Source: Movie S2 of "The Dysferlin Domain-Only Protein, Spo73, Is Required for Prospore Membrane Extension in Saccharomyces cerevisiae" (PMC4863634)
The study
The authors use diploid Saccharomyces cerevisiae induced to sporulate, a process in which new membranes called prospore membranes form inside the mother cell and become the plasma membranes of the spores. They compare wild-type cells with deletion mutants to ask what the gene SPO73 does in this process.

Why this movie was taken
It shows a cell lacking both copies of SPO73 (strain TC545, fast-sporulating SK1 background); companion movies show wild type and a spo71 deletion. Cells express GFP-Spo20(51-91), a lipid-binding domain used as a prospore membrane marker, shown in greyscale (bright = marker). Single panel. Cells were sporulated for 6.5 h before filming, then held at 28°C. Each frame is a projection of a 12-image z-stack, one every 2 min; the printed clock runs from 0 to 110 min. Played at 5 frames/s. A white arrow and a text label appear in the first frame; the paper does not explain the arrow. No scale bar is visible in the frames supplied.

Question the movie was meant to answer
How do the number, size and shape of the prospore membranes change over time in a cell without SPO73?

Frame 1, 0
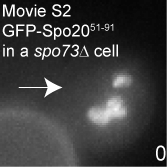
Sporulating yeast builds new cells inside an old one. In normal meiosis II, secretory vesicles dock and fuse at the modified outer plaques of the four spindle pole bodies, starting a prospore membrane at each. Each double-membrane sac then extends around a nuclear lobe and some cytoplasm, with a protein coat at its open rim. After closure, its inner membrane becomes the spore's plasma membrane, and spore wall is laid down between the two membranes. GFP-Spo20(51-91) binds acidic lipids, notably phosphatidic acid, and so reports where prospore membrane is. The experiment asks whether these membranes still start, enlarge, round up and stay separate without SPO73.

This cell has already begun making prospore membrane: the marker is concentrated in short, compact patches deep in the cell, over only a dim cytoplasmic background. One small patch stands alone, while a larger lobed mass probably combines two or three membranes lying close together or overlapping in the projection, so four initiation sites are plausible but not countable. None yet shows a clear hollow outline, which fits early, small membranes. Initiation therefore does not require Spo73. The neighbouring cell, partly in view, has diffuse marker and a faint rim but no obvious prospore membranes.

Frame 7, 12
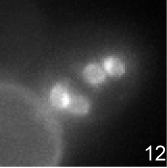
The cell is enlarging four separate prospore membranes, so all four initiation sites now look productive without Spo73. The lobed mass resolves into three bodies by about 6–8 min, and with the solitary one this supports the four suspected earlier. They now lie as two close pairs, perhaps reflecting movement of the meiosis II spindle poles and nuclear lobes they cap, although rotation of the cell could also separate them in projection.

The solitary membrane lengthens into an oval by 8 min, then looks shorter and rounder by 12. One neighbour becomes nearly circular by 10 min, with a hint of a brighter rim, and then holds that width to 12. Continued vesicle fusion probably supplies the growth. Roundness now does not mean closure: in the companion wild-type movie the four young sacs are also small and nearly round at 8–14 min, and only later become long ovals, which round again at the end. So far this cell looks close to normal. The brightest patches lie where membranes meet, probably from overlap rather than fusion.

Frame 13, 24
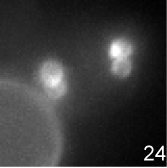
The cell is spreading its four prospore membranes into two well-separated pairs, probably because meiosis II spindles are pushing the poles and nuclear lobes apart. The gap opens mainly between 12 and 18 min and then nearly holds, while both pairs swing to lie across the line joining them. That would fit two roughly side-by-side spindles in anaphase II, each pair combining one pole from each spindle. Neither spindle nor nucleus is labelled, so rotation may contribute.

Growth does not keep pace: individual outlines stay about the same size and compact, and the pair farther from the neighbouring cell looks slightly more compact by 24 min. Wild-type membranes normally lengthen greatly around the nuclear lobes at this stage, so extension may be faltering, although sacs tilted toward the viewer would look shortened.

One correction: the brightest spot in that farther pair now sits away from the contact, so overlap between neighbours cannot explain it; folded or edge-on membrane is likelier.

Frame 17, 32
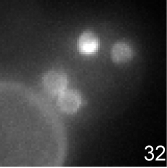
The cell now holds four small, nearly round prospore membranes that are coming apart within their pairs. The farther two are distinct by 26 min and reach full spacing by 28, about one and a half sac widths between centres; they then hold that distance while the line joining them turns. The nearer two slide apart but still touch or overlap. Meanwhile the pairs move slightly closer together, so continued spindle elongation is not the obvious driver. Probably anaphase forces are ending, though cell rotation could contribute.

The sacs do not enlarge: the dimmer of the farther two keeps the width it had near 10 min. All four stay round while their arrangement shifts, which makes tilt a weaker explanation for the missing elongation. In the companion wild-type movie, sacs pass through a similar small round stage and are ovals by this time. Without Spo73, the membranes thus seem to remain at the early round stage, probably because membrane supply or shaping fails. Early closure is less favoured, since in other work the partner mutant spo71Δ also makes small sacs without closing them prematurely (PMC10890087); closure itself remains unseen.

The nearer pair's bright contact patch fades as the two separate, supporting overlap there. The brightest sac keeps a one-sided patch after leaving its neighbour, so folded membrane or clustered vesicles remain likelier in that case.

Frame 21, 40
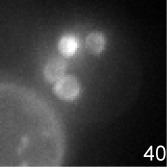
The four prospore membranes now behave as separate sacs that shift position, keep their order and do not enlarge. The nearer two part completely by 34–36 min, confirming that their contact was overlap or touching rather than fusion, and then touch again by 38. Between 36 and 38 min all four gather into an arc on one side of the mother cell, and they remain clustered at 40. Such a quick rearrangement suggests cytoplasmic drift, cell rotation or both, with little spindle constraint left. The marker cannot show whether the sacs have closed, or whether each holds a nucleus.

The brightest sac's patch swings part-way around it and persists, so it is probably lipid-rich or folded membrane attached to a turning sac.

The neighbouring cell is starting its own prospore membranes: faint spots appear at 34 min and become brighter short patches by 40, against still-abundant diffuse marker. If it is also spo73Δ, as expected for this culture, it directly shows initiation without Spo73.

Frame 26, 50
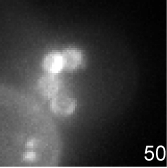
The cell keeps its four prospore membranes small and nearly round, now gathered into a chain along the side facing the neighbouring cell. The outlying sac closes its gap to the brightest one by 42–44 min and stays beside it, and the chain then drifts slowly toward the neighbour. All four outlines remain distinguishable, so this looks like crowding or overlap in projection, not fusion. The sacs move largely as a group, so cytoplasm, or rotation of the cell, may be carrying them together.

Arrested size now spans more than 20 min, so a brief pause in extension is unlikely. The sac nearest the neighbour shows a dimmer centre and an uneven rim, consistent with a hollow sac; the weaker side could be an opening or merely uneven marker, so closure stays unresolved.

The neighbour concentrates more marker in compact patches, with fainter extra ones at 46–48 min. Its peripheral signal becomes less distinct, perhaps through redistribution, though focus could explain that.

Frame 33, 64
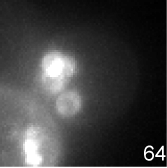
The cell still holds four prospore membranes at their small size, and the sac nearest the neighbour now looks like a complete small sphere. Its uneven rim at 50 min becomes a nearly continuous circle by 60-64 without widening, making a large side-facing opening less likely. An opening facing the viewer, or one too small to resolve, remains possible, so closure is suggested rather than shown.

The other three sacs crowd together. The outlying one swings against the brightest by 52-54 min, and the middle one slides partly under them by 60, briefly leaving a gap from the fourth. Their edges remain partly traceable, favouring stacking in projection over fusion. The broader bright patch probably adds overlapping membranes to the earlier lipid-rich or folded region.

The neighbour shows at least three patches at 52-56 min. The two brighter ones intensify and join in outline by 60-64, while a fainter one stays distinguishable beside them. It is probably adding membrane at several initiation sites that now overlap, though a focus shift could contribute. Early membrane assembly thus proceeds there while the older sacs stay small.

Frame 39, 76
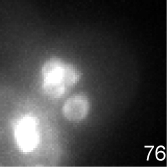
The cell keeps its four prospore membranes separate but still does not enlarge them, more than 40 min after they rounded up. The three crowded sacs shuffle around one another: they spread into three distinct lobes at 70 min, the middle one is almost hidden beneath the brightest at 74, and it reappears by 76. That reversibility is strong evidence for stacking rather than fusion. The fourth sac keeps its near-continuous rim and dimmer centre while it moves, at essentially unchanged width. A stable little sphere fits closure or a very small opening. Whether it holds a nucleus is unknown, and capture could well fail in so small a sac.

The neighbour gathers its membranes into one broad, intensely marked oval. One patch is still separable at 66 min, but it joins the others in outline by 70 and the mass then widens. Continued membrane assembly is likely, although saturation hides individual sacs.

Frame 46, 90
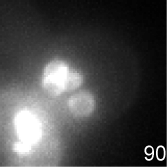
The cell keeps its four prospore membranes small and round, about 60 min after they stopped extending. The fourth sac holds its width while it first stands clear of the crowded three, at 78-84 min, and then returns until it nearly touches the closest of them by 88-90. The mother cell's faint far edge shows how little of its volume the sacs enclose; in the companion wild-type movie the sacs grow into long ovals and end as much larger spheres. Without Spo73, then, the shortfall lies in extension rather than in sac number or persistence.

From 80 min the fourth sac carries a small bright patch on the side toward the neighbour, within an otherwise dimmer rim. This could be folded membrane, attached vesicles or a closure scar; the marker cannot distinguish them.

The neighbour's membrane mass tilts by 80 min and turns back by 88, so the widening I attributed to assembly may partly be rotation. A lobe then emerges at 88 and is distinct by 90, probably one membrane moving out of the overlapping group.

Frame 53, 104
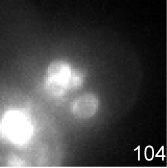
The cell still holds four small, round prospore membranes, with no renewed extension about 70 min after rounding. The crowded sacs slide slightly apart, and by 100-104 the one nearest the neighbour shows its own rounded outline and dimmer centre, much like the fourth sac. The saturated area shrinks to a compact patch on the brightest sac while the fourth sac dims little, so reduced overlap explains this better than bleaching alone. The remaining patch is probably the folded or lipid-rich membrane seen since early on. The fourth sac keeps its width and its side patch, and again stands slightly clear of the others. Small, stable spheres fit closure but do not prove it or date it; in other work spo71Δ cells make small round sacs without closing them early (PMC10890087).

The neighbour's emerging lobe detaches by 92-94 and moves away, confirming a membrane separate from the main mass, which looks rounder by 100. Meiosis II spindle elongation could separate them, as suggested for the first cell, but rotation or drift is equally possible. The main mass remains too saturated to count its sacs. A much smaller marker spot shows in the neighbour's cytoplasm at 100-102 and dims by 104.

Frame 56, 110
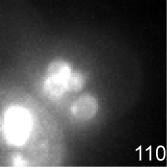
The cell ends the movie with four small, round prospore membranes, about 75-80 min after they stopped extending. The three crowded sacs keep traceable outlines, and the fourth keeps its width and its side patch, which looks more compact by 110. A local lipid-rich fold, attached vesicles or a closure scar would all still fit. Without Spo73, the cell therefore starts the normal number of membranes and keeps them separate, but fails to extend them. Closure and nuclear capture remain unseen here; in the companion movie of the same mutant with labelled chromatin, at least one small sac ends round with chromatin beside it rather than inside.

In other work, Spo73 and Spo71 form an adaptor that brings the lipid-transfer protein Vps13 to prospore membranes (PMC8372973). Poor lipid supply or a defect in membrane shaping could thus underlie the arrest, but this movie cannot separate them.

The neighbour's main mass swings from tilted to upright by 106 and then nearly holds, again suggesting rotation rather than growth. The small marker spot in its cytoplasm is distinct again at 106-108 and weaker by 110, perhaps a vesicle cluster or a membrane passing in and out of focus.

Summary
Sporulating yeast normally starts a prospore membrane at each meiosis II spindle pole, then extends it by vesicle fusion and lipid supply until it encloses a nuclear lobe and closes into a round sac. The GFP-Spo20(51-91) marker shows where these acidic-lipid-rich membranes are. At 0 min, this spo73Δ cell already had compact membranes, which resolved into four by 6-8 min. They enlarged briefly, one reaching its final width by about 10 min, and separated into two pairs at 12-18 min, consistent with anaphase II. By 24-32 min all four were small and nearly round. From 36-38 min they gathered on one side of the cell, where they shuffled, overlapped and reappeared without evident fusion. They stayed small to 110 min, enclosing little of the mother cell. The neighbour, probably also spo73Δ, began concentrating marker into patches at 34-40 min and formed a large, saturated mass. A second body separated from that mass at 88-94 min.

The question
The movie largely answers the question for one cell. Membrane number is clear: four from about 6-8 min, distinguishable at 32 and 50 min, with no evident loss or fusion later. Size and shape are also fairly clear: after modest early growth, the membranes are small and nearly round by 32 min, and the best-isolated sac changes its width by only about 5% from 34 to 110 min. The companion wild-type cell shows what is missing. Its four sacs are also small and round at 8-14 min, but they then grow into long ovals and round abruptly at 86-88 min into spheres about one and a half times as wide as the largest sac here, if both movies share a magnification. Without Spo73, then, initiation succeeds but extension stops near the early round stage, in line with the smaller membranes measured in other spo73Δ cells (PMC4659569). The movie does not show whether the sacs close or capture nuclei, and it has no scale bar.

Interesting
1. The sacs are round long before wild-type sacs make their final, abrupt change from oval to round, and no such abrupt change is seen here. Perhaps they never leave the early round stage, rather than rounding up early. In other work, spo71Δ sacs do not close prematurely (PMC10890087). Confidence is moderate for the pattern, low for the cause. Imaging the rim protein Don1 or Ssp1 with a spindle marker would show when they close, as would removing Ama1, which promotes closure in other work.

2. One sac keeps a bright patch from about 24 min, and another gains a side patch at 80 min. These could be folds, attached vesicles, lipid-rich domains or closure scars. Their persistence is fairly certain, their identity unknown. Electron microscopy and a second lipid marker would help.

3. The sacs cluster on one side after 36 min. Perhaps they have lost their nuclear anchorage: in the companion spo73Δ movie with labelled chromatin, at least one small sac sits beside chromatin rather than around it. Cell rotation or drift could contribute; confidence is low. Labelling nuclei, spindle poles and the mother cell's outline in this view would test it.

